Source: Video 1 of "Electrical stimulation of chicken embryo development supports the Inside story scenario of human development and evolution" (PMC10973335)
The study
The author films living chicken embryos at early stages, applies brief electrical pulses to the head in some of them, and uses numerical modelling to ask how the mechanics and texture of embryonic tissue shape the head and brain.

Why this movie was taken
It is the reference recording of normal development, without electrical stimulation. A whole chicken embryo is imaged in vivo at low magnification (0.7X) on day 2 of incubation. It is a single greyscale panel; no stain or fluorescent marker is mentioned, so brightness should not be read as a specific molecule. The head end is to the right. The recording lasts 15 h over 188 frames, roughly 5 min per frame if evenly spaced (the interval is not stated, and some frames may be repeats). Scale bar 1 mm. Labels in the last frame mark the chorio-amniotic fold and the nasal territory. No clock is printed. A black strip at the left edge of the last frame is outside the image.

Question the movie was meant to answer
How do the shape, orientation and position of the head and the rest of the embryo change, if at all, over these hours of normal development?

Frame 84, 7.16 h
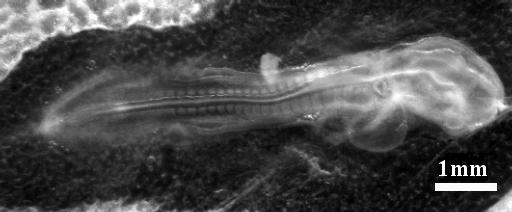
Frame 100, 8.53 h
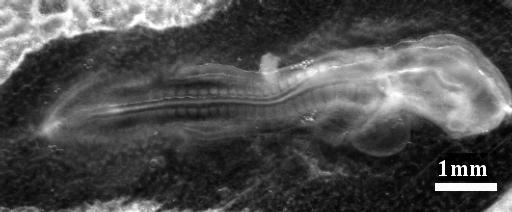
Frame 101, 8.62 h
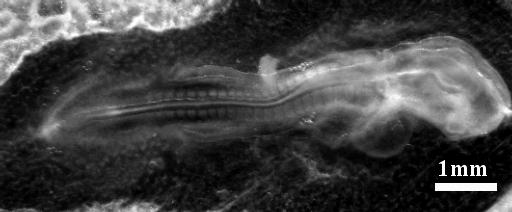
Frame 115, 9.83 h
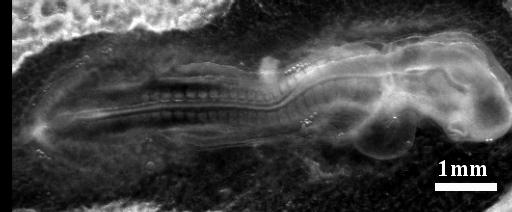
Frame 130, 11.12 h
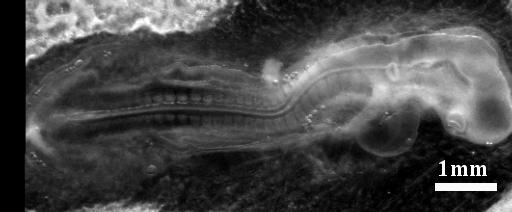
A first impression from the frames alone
The axis bends at the level of a bright mass on the flank, which may act as a mechanical pin. Seen: a bright cone-like mass touches the somite row from 0 h, before any bend. From about 7 h the neural tube steps beside it, and through 15 h the straight trunk ends and the arch begins close to that level. The mass stays there while it fades or is partly covered. The notes never mention it. Inference: if it is an adhesion to the overlying membrane, a scar or a clot, it could anchor the flank and set where the trunk stops following the turning head. That would make this reference embryo's hinge position partly accidental. Alternative: debris that happens to lie where normal cervical flexure and torsion end.

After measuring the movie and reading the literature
Chick neck bends beside an unexplained lump
In the one chick embryo filmed, the neck bend forms within about one body segment of a bright lump, but deep segments slide past the lump and no lump-free embryo of this age is available, so whether the lump affects the bend is untested.

As a chick embryo passes through its second day, its head flexes and rolls onto its left side while the trunk still lies flat. The axis must make a step between them. In this reference movie the step forms beside a bright lump on the left flank, and the first reader asked whether the lump pins the body.

What cannot be tested comes first. There is one such embryo. None of the five other movies opened shows a day-2 trunk, and nothing was removed or moved. Cause is therefore untested.

What is seen is the closeness. The lump is there at frame 1, when the axis is almost straight. The axis angle then grows from about 3 to 69 degrees. In 100 of 100 frames from 75 to 174 the concave curvature peak lies within 0.25 mm of the lump along the trunk, median 0.13 mm, about one somite.

A rigid pin on the somite row fits poorly. Projected along the trunk, the lump falls back by 1.8-2.4 somites over the movie. Patch tracking agrees for the later part: between frames 84 and 174 trunk somites on both sides move about 30 pixels and the lump 14. But a perpendicular projection shows no slip up to frame 101, when the bend is already forming, and two patches beside the lump tracked poorly, one ending almost level with it. So the late slip is well supported and the early slip is not. A pin on the surface skin alone is not excluded.

One result favours a softer effect. From frame 115 to 174 the hinge moves tailward by about 1.2-1.5 somites together with the lump. A sliding obstacle could do this. So could the normal tailward spread of body rotation (classical staging, recalled and not retrieved), or the fold pushing the lump along.

The source paper already notes the bend, as a physiological "negative curl" in Video 1; the passages I read do not mention the lump. Its simulation shows a similar curl, but with an end that looks clamped, so it does not show that a bend arises without an anchor. Supplementary Fig. 2 has a lump-free embryo with a gentler step, older and differently prepared. Several supplementary pages remain unopened.

My judgement: ordinary bending beside incidental material, about 65%; a soft obstacle, 15%; a lump carried along by the bend, 12%; a fixed pin, 8%. The modest lesson concerns this embryo only: the control recording carries unidentified material at its hinge, so the sharpness of that hinge should be checked in others before being treated as a standard.

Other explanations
1. Rigid pin holding one somite level: FOR co-location in 100 of 100 frames and no perpendicular slip to frame 101. AGAINST later movement of somites past the mass, and mass-top-to-midline distance growing from about 37 to 51 px. A pin on the surface skin alone, with deep somites sliding beneath, is not tested. About 8%. 
2. Soft or sliding obstacle that sharpens or positions a bend that would form anyway: FOR late joint drift and the sharp 69 deg angle. AGAINST no local dent or strain separable from the bend; no control. About 15%. 
3. Reverse: bend and amniotic fold carry the lump along in the notch. FOR fold specks reach its base by frames 149-174. AGAINST the mass was beside this level before the bend. About 12%. 
4. Registration artefact: rejected for the co-location, which is measured between two objects in the same frame.

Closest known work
Nearest, opened: PMC10973335, the source paper. Same movie, same neck bend (negative curl). Left as new: only that an unmentioned lump lies within about one somite of that bend in this one embryo, and that somites later slide past it. Opened for targeted passages: PMC3960272, chicken anterior amnion fold in ex ovo culture to HH12; head sinking and membranes, with no neck hinge or lateral pin in the passages returned. Abstract openings only: PMC3212891 (stiffness of HH10 chick embryos), PMC7109633 (axial strain on chick embryos alters somites). The membrane-torsion literature was searched without a direct hit, which says nothing about papers outside this collection.

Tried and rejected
Rigid pin of the somite row (later slip); bleaching or dissolution of the mass (small brightness loss, base covered); co-motion of the mass with background membrane (tracks fell to correlations of 0.06-0.32, not used); hinge position before frame 75 (angle near or under 12 deg, noisy). Perpendicular projection was not used after frame 101 because its foot jumps to the arched limb, but its no-slip result before that is reported as evidence against my reading.

